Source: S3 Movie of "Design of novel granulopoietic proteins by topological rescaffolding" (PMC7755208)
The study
The authors design small proteins on a computer by moving the receptor-binding residues of the cytokine G-CSF onto simpler, unrelated scaffolds. They test these designs on NFS-60 cells, a mouse blood-forming cell line routinely used to measure responses to G-CSF, and on human blood stem cells.

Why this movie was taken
It is one of four matching 10-day recordings of NFS-60 cells: PBS only, the design Moevan, the design diSohair2, or recombinant human G-CSF. This one is diSohair2, a two-chain helical bundle carrying two copies of the grafted site; the related 10-day growth plot used 367 nM. The image is greyscale transmitted light with no fluorescent marker evident, probably from the IncuCyte live-cell imager used for the growth assays. Single panel; printed field 1.75 x 1.29 mm, scale bar 400 µm. The clock at bottom right runs from 0d 0h 0m to 9d 16h 0m over 60 frames, so roughly 4 h per frame.

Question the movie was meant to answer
How, if at all, does the cell population change over ten days with diSohair2, and with what timing?

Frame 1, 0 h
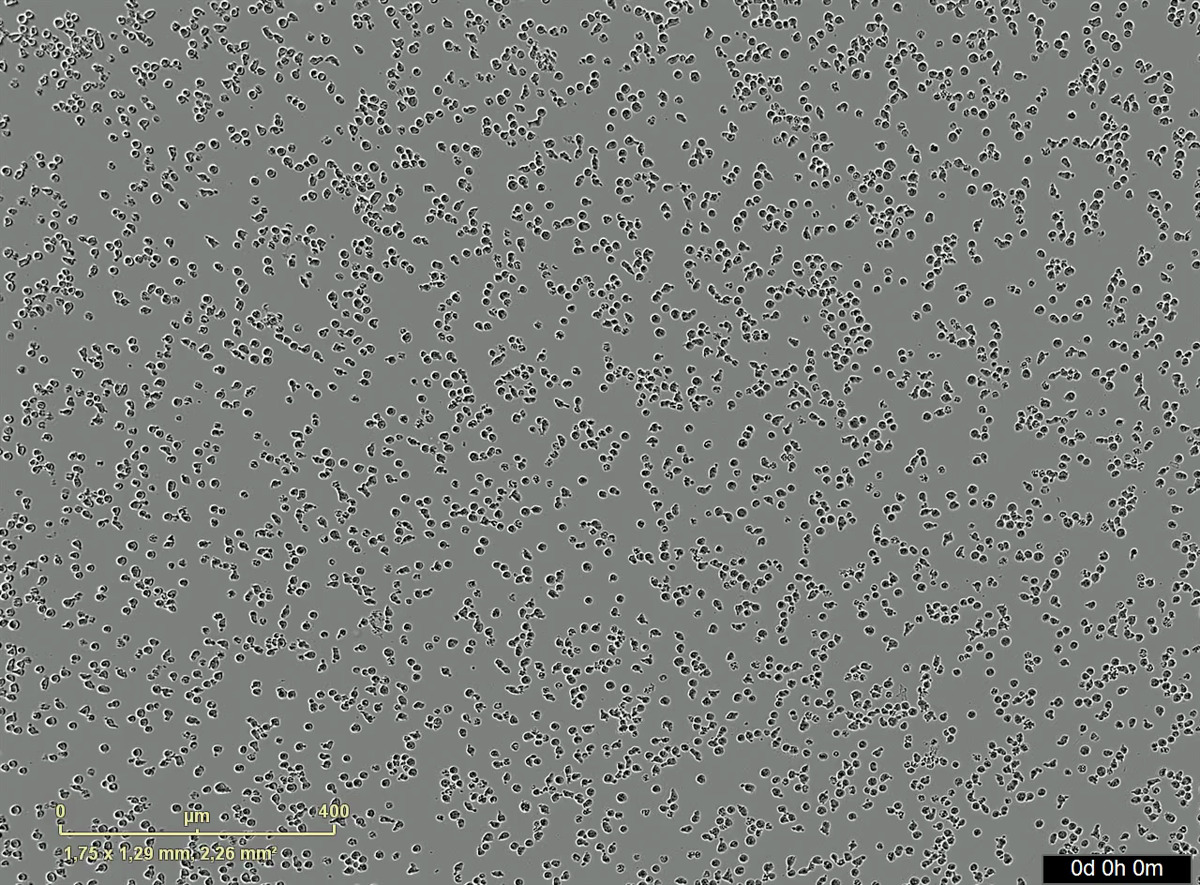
NFS-60 cells are mouse myeloid leukaemia cells that, like normal blood progenitors, need a cytokine to survive and divide; cultures are usually kept going with IL-3, and G-CSF can take its place. In the natural system, G-CSF brings two G-CSF receptors together on the cell surface, so the JAK kinases on their tails activate one another and switch on STAT3/STAT5, ERK and PI3K–AKT signalling, which drives the cell cycle and restrains apoptosis. diSohair2 keeps little of G-CSF beyond its grafted receptor-contact residues, but carries them twice, so one molecule could in principle pair two receptors. Population growth is therefore a test of whether that pairing is productive; without it, cytokine-starved cells would be expected to stop dividing and die over the following days.

At the start the cells are a sparse, dispersed population, roughly 3,000 in the field, singly or in small loose groups with most of the floor still bare, so there is ample room to expand. Most are round, sharply outlined and apparently intact, while some are elongated or drawn out to a point, probably polarised or crawling. About one in seven of the isolated cells is small, and many of these are ragged and granular, so they are probably dying or already dead. Receptor signalling itself is invisible here, and one frame cannot show whether any cell has responded.

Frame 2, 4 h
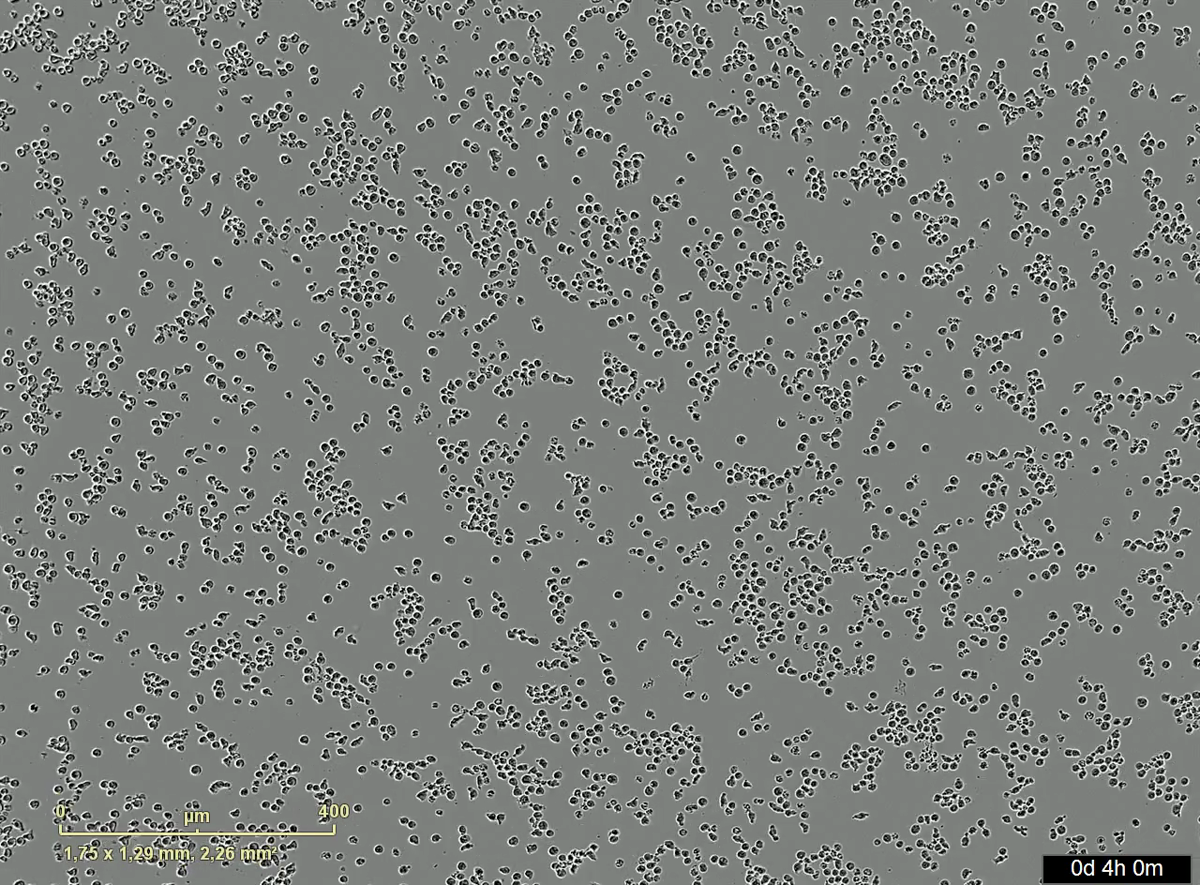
Over the first four hours the cells mainly rearrange: they gather into looser-to-tighter clusters, many of a dozen or more touching cells, with wider bare floor between them, while the population stays about the same size. Individual cells cannot be matched across a 4 h gap, so some divisions could be hidden. Even so, clusters appearing as neighbouring areas empty point to redistribution rather than clonal growth. NFS-60 cells attach only weakly, so crawling, cell–cell sticking and drift in the medium after plating could all contribute; elongated and pointed cells are still present, which fits some active movement.

Most cells remain round and sharply outlined, with no wave of shrinkage or fragmentation. This does not yet show that diSohair2 works. Cytokine receptors typically activate JAK–STAT within minutes, but a population doubling takes many hours, and starved cells can also survive this long on residual signalling and existing survival proteins.

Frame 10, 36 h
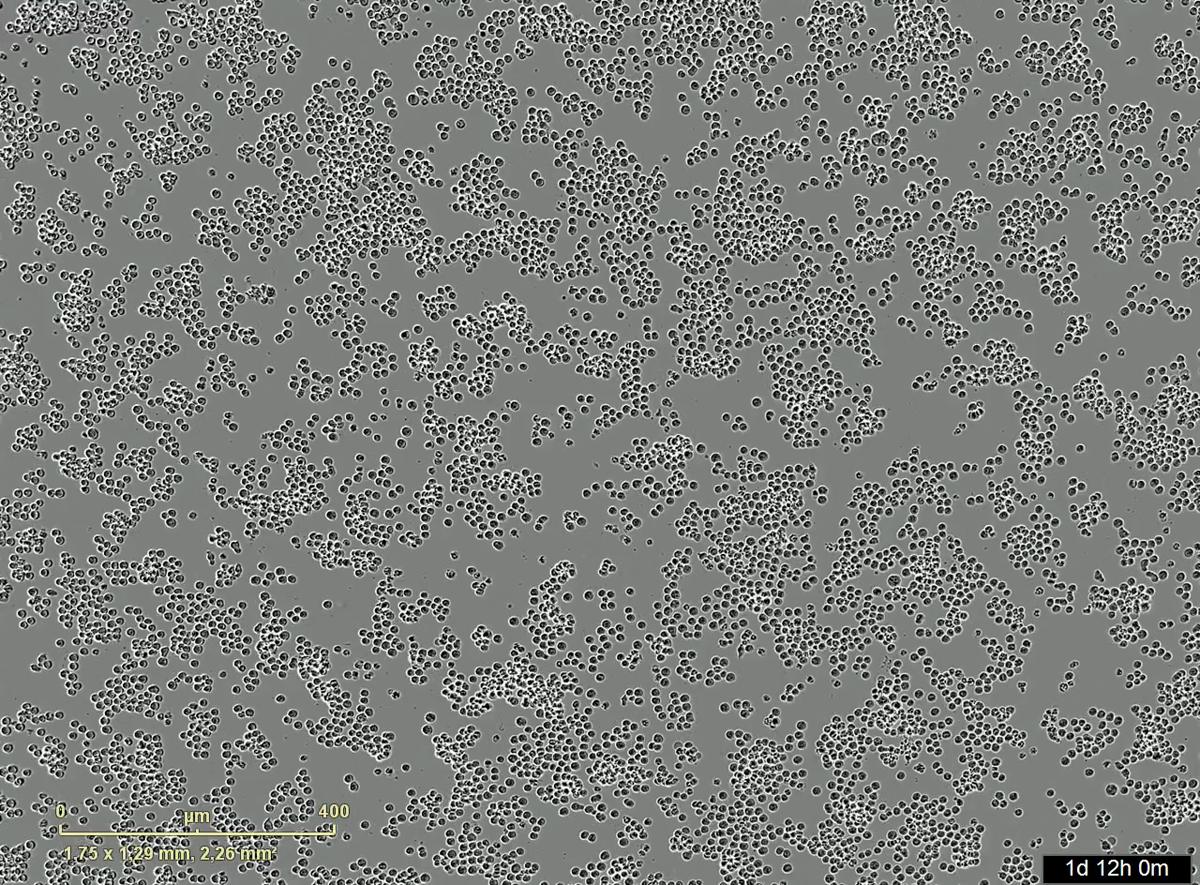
The NFS-60 population is now expanding: net cell number stays flat through about 12 h, edges up by 16 h, is nearly a fifth higher by 20 h and reaches just under twice the 4 h level by 36 h. Because crowding increases across the whole field and existing clusters enlarge while smaller groups persist between them, division explains this better than redistribution, although some drift probably continues. Daughters appear to stay beside their parents, building broad patches, some apparently starting to pile up.

Before and as numbers begin to rise, the cells enlarge: the projected area of isolated round cells grows by about a tenth between 4 and 16 h, then falls back as division takes over. That is what cells do when they build mass in G1 before dividing. Clearly elongated cells also drop from about one in six of those isolated to about one in ten by 12–16 h, though that could be settling after plating. Small, ragged cells persist but do not increase in number among those isolated, so births clearly exceed deaths.

The delay fits cells needing to grow and copy their DNA after receptor signalling starts. Productive receptor pairing by diSohair2 is the likely driver: in the matching PBS recording, the cells shrink and their number does not rise over these hours.

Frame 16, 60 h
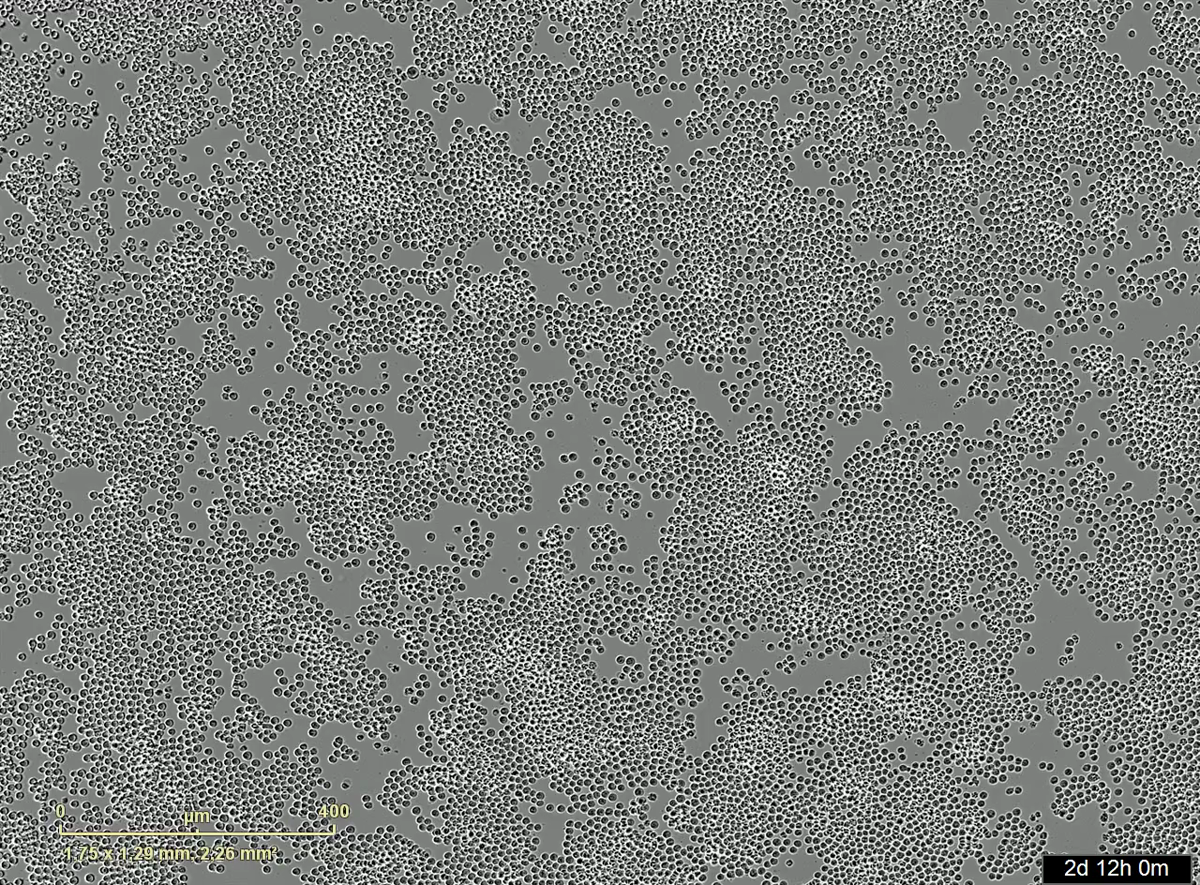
The NFS-60 population keeps dividing, with no sign of stopping. Countable cells rise about 1.7- to 1.9-fold in these 24 h, and piled-up cells are undercounted, so the true increase is probably close to another doubling and the cells have made nearly two net doublings since 4 h. The patches thicken and spread from where they already stood, then fuse into a nearly continuous sheet with shrinking bare gaps, so the floor left open falls from about 40% to 15%. This fits daughters staying near their parents and pushing neighbours outward, though drift may help. Patch centres are now so tightly packed that some cells probably sit on top of others.

Most cells remain round and sharply outlined, with little debris, so survival as well as division is being supported. Sustained JAK–STAT signalling from diSohair2-paired receptors is the likeliest driver. In the matching PBS recording, cell number drifts down over these same hours and many cells look shrunken and ragged, which argues against residual cytokine or cytokine-independent growth.

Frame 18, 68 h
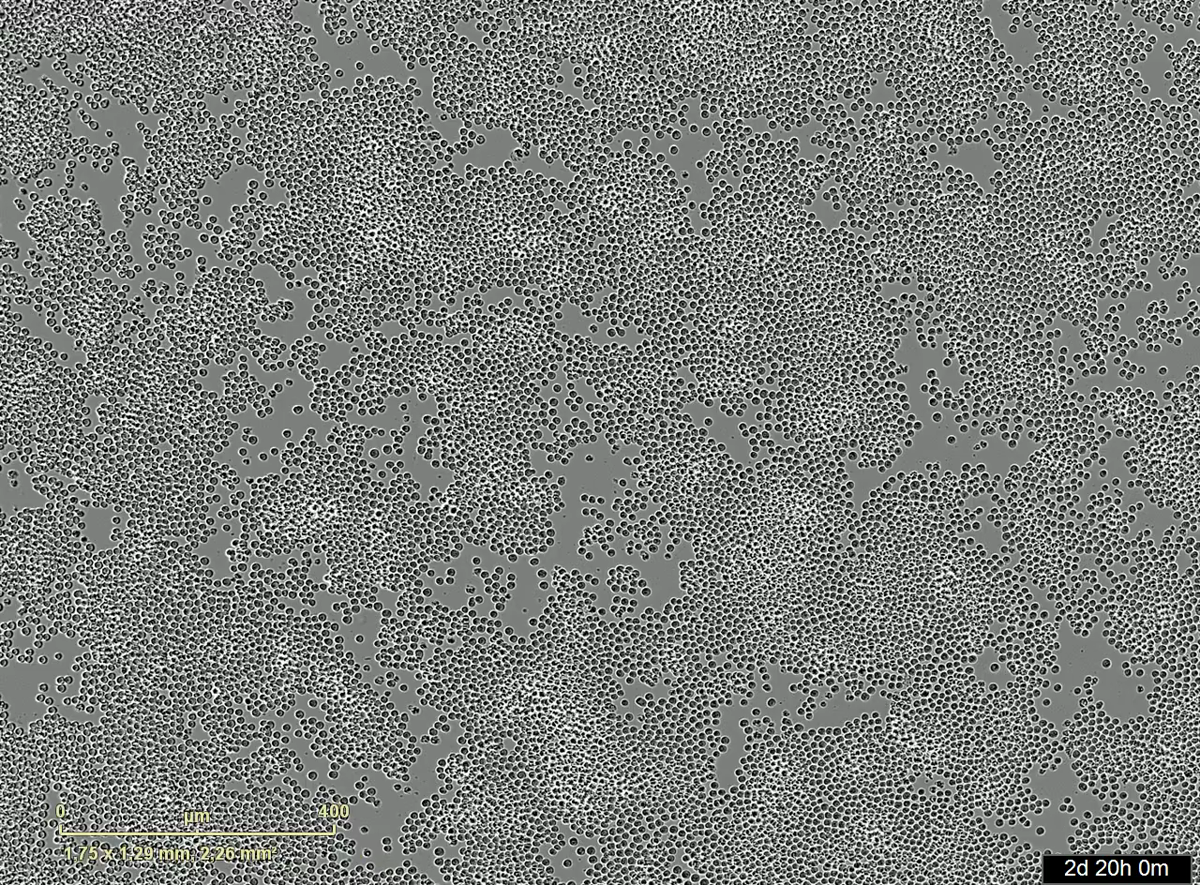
The NFS-60 population is still growing, with no visible break in pace. Bare floor shrinks by about a third in 8 h, to roughly a tenth of the field, and cells pack more tightly within the patches, consistent with the roughly one-day doubling seen before. The remaining gaps keep recognisable outlines while narrowing from their edges, and small islands inside them persist, so growth in place still explains the filling better than wholesale drift. Gap-edge cells stay round rather than flattening or stretching into the space, which suggests that crowding from division, more than active crawling, pushes the margin outward.

Crowding has not visibly restrained division. Weakly attached blood-forming cells generally lack the contact inhibition of epithelia; their limits are more often nutrients, acidification or cytokine supply. Few shrunken cells or fragments are visible, so survival signalling, probably from diSohair2-engaged receptors, appears to be holding. As cells increasingly pile up, covered area will begin to underestimate cell number, so a later plateau in coverage need not mean that division has stopped.

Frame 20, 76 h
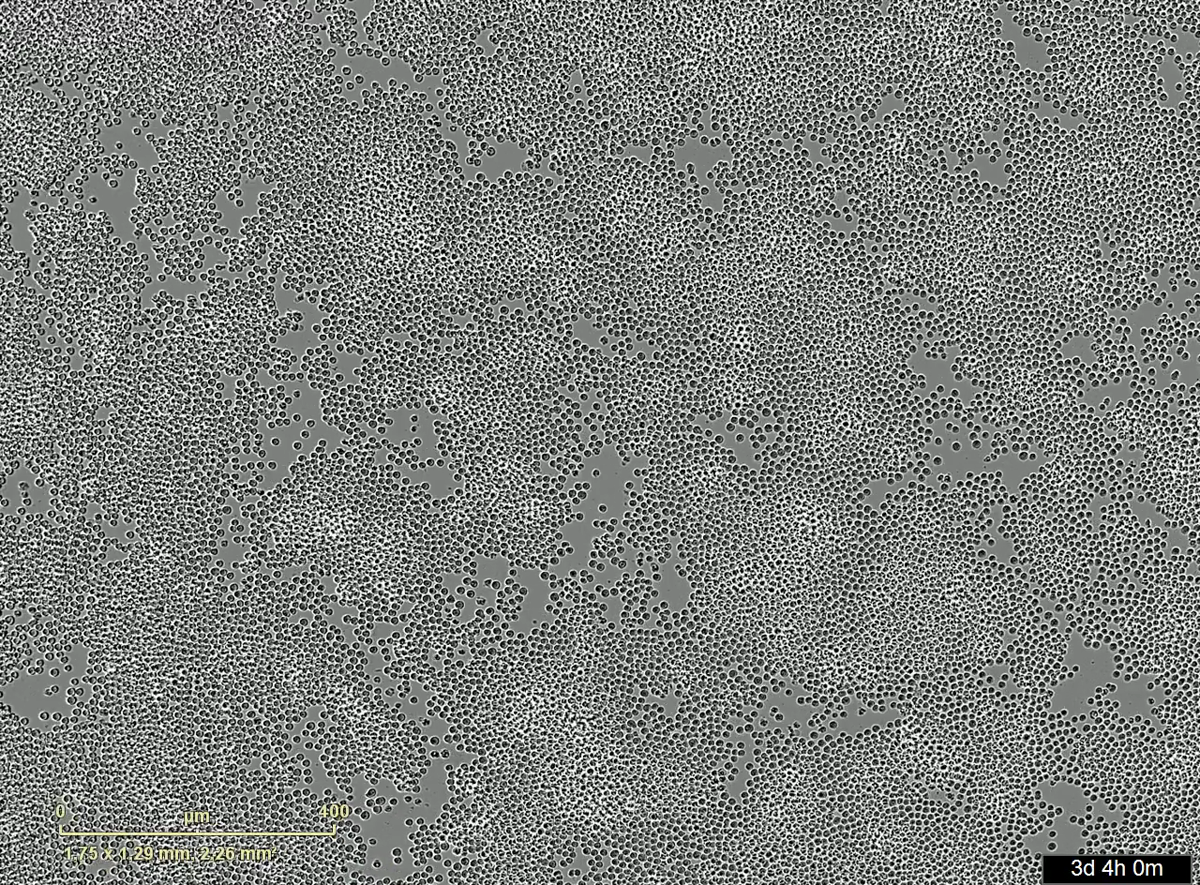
The NFS-60 population is still expanding through its third day, with no visible pause in either half of these 8 h. Bare floor falls by roughly another third to a half, and the thick, overlapping areas widen, so cell number is rising by more than coverage shows. The gaps fill partly from within: more loose, round single cells now dot their interiors and blur their margins, a small refinement to the earlier picture of edges simply pushed inward. These could be daughters of the small islands or cells shed from crowded patches; 4 h sampling cannot separate the two.

Shrunken cells and debris remain scarce, so survival is keeping pace with division. The growing population should also be using up more ligand, since in other work cells internalise and degrade G-CSF with its receptor. If diSohair2 was supplied at 367 nM, as in the related growth plot, it probably remains in excess, making nutrients or acidification the likelier first limit.

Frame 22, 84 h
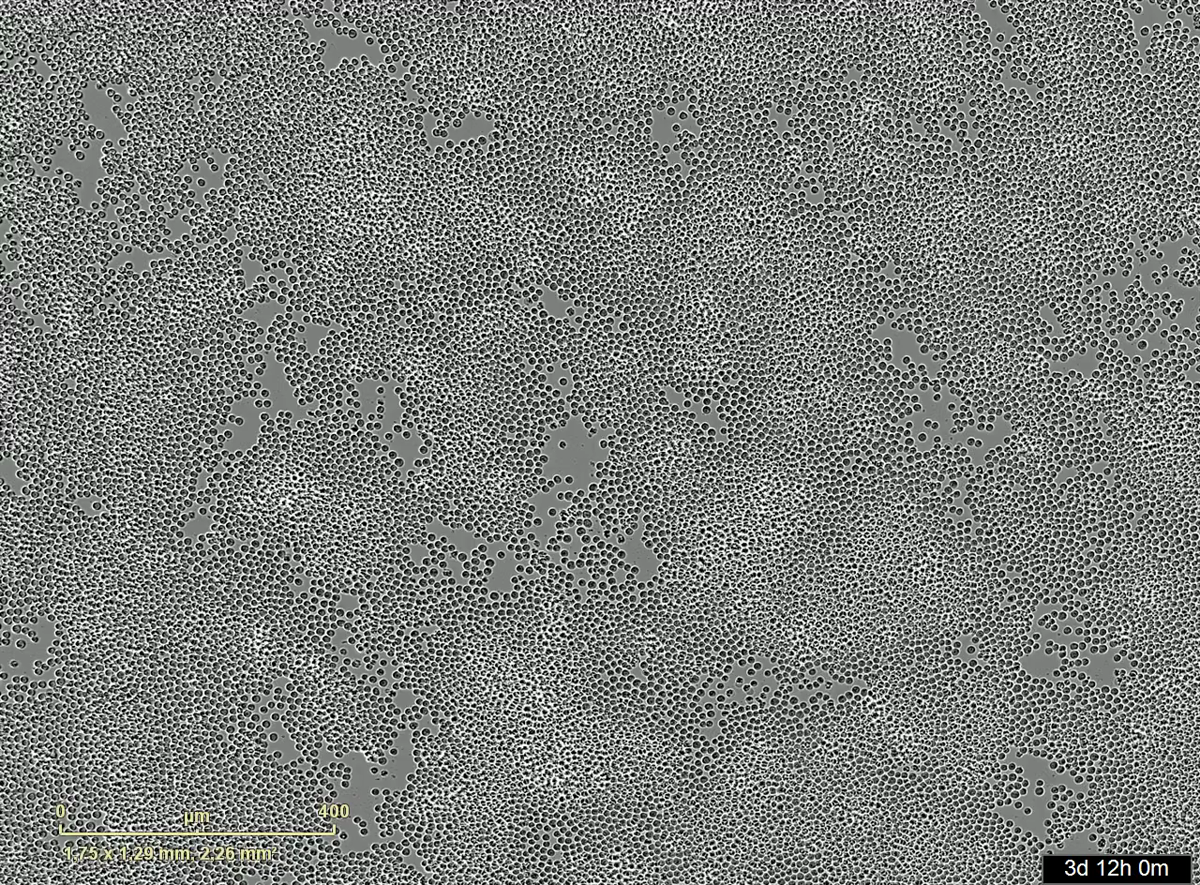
The NFS-60 population is still becoming denser, but its new cells now go mainly into packing and stacking rather than covering floor. Bare area falls by perhaps another third, less clearly than over the previous 8 h. Small gaps close or fill with round cells, while several larger ones, including the central gap, keep almost the same size. A one-day doubling would add about a quarter more cells in 8 h, far more than these remnants could hold, so most daughters must be squeezing between or settling over neighbours. The broader, more continuous crowded areas support this, although slower division could also contribute and coverage can no longer separate the two.

The gaps shift together by several cell widths, so this is sheet drift or image repositioning, not active migration. Cells in the open remain round and sharply outlined, with little debris, so there is no visible sign of failing survival signals. That fits continued stimulation by diSohair2, but does not prove it without the PBS recording.

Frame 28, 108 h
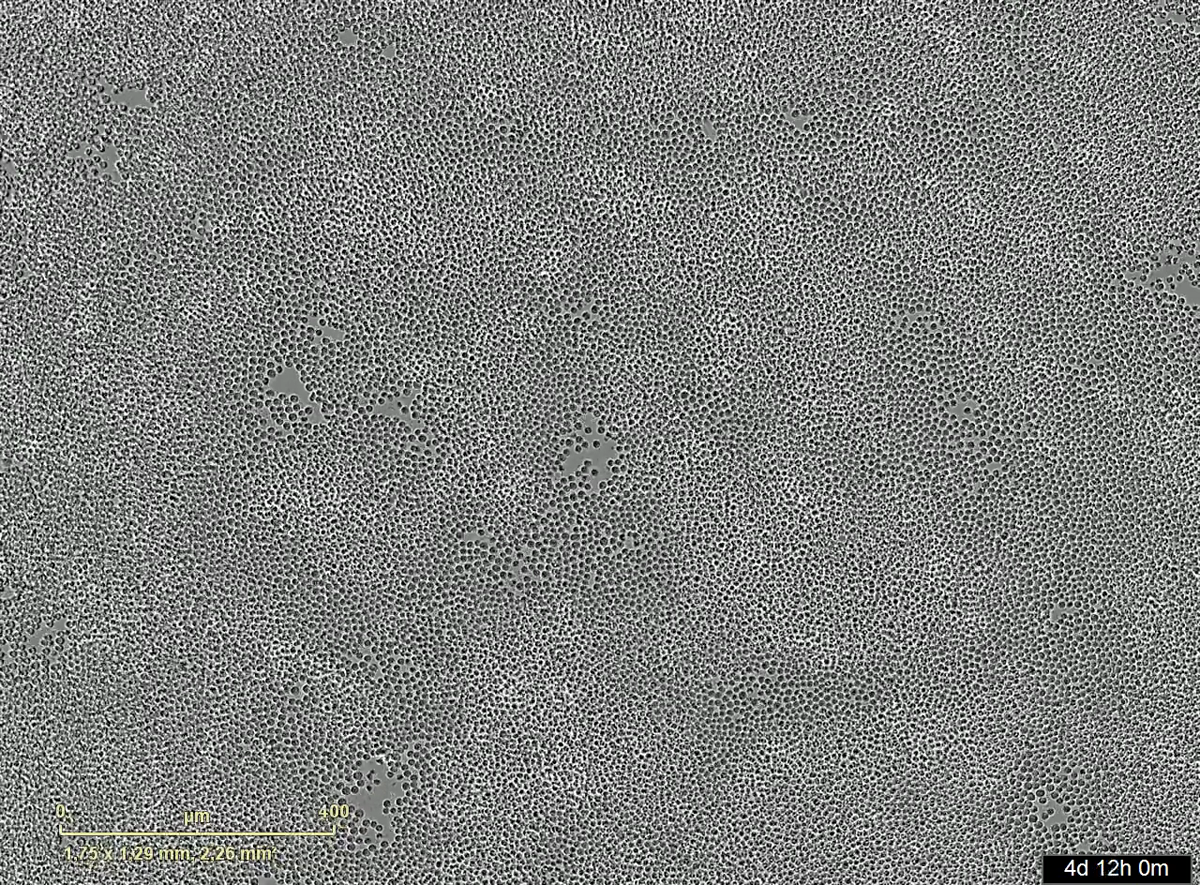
The NFS-60 population has grown into a nearly closed, multilayered lawn, with bare floor falling from about 4% of the field to roughly half a percent in 24 h. Small gaps and those already dotted with cells close first. The central gap, with a few single cells already inside it, shrinks only slowly until about 100 h, then loses more than half of its open floor by 108 h as more round cells appear in it, probably squeezed from its rim or settling from crowded layers above.

A daily doubling would have overfilled these remnants many times, so their persistence means that most new cells stack up, that division is slowing, or both. The thick patches now merge into a more even, overlapping carpet, which favours continued stacking. Individual outlines there are harder to read, probably because cells lie at several depths, so early shrinkage or death could be hidden.

Cells at the remaining gaps are still round and intact with little debris, so there is no visible collapse in survival by day 4.5. This fits sustained diSohair2 signalling, but coverage is now nearly saturated and can say little about further growth.

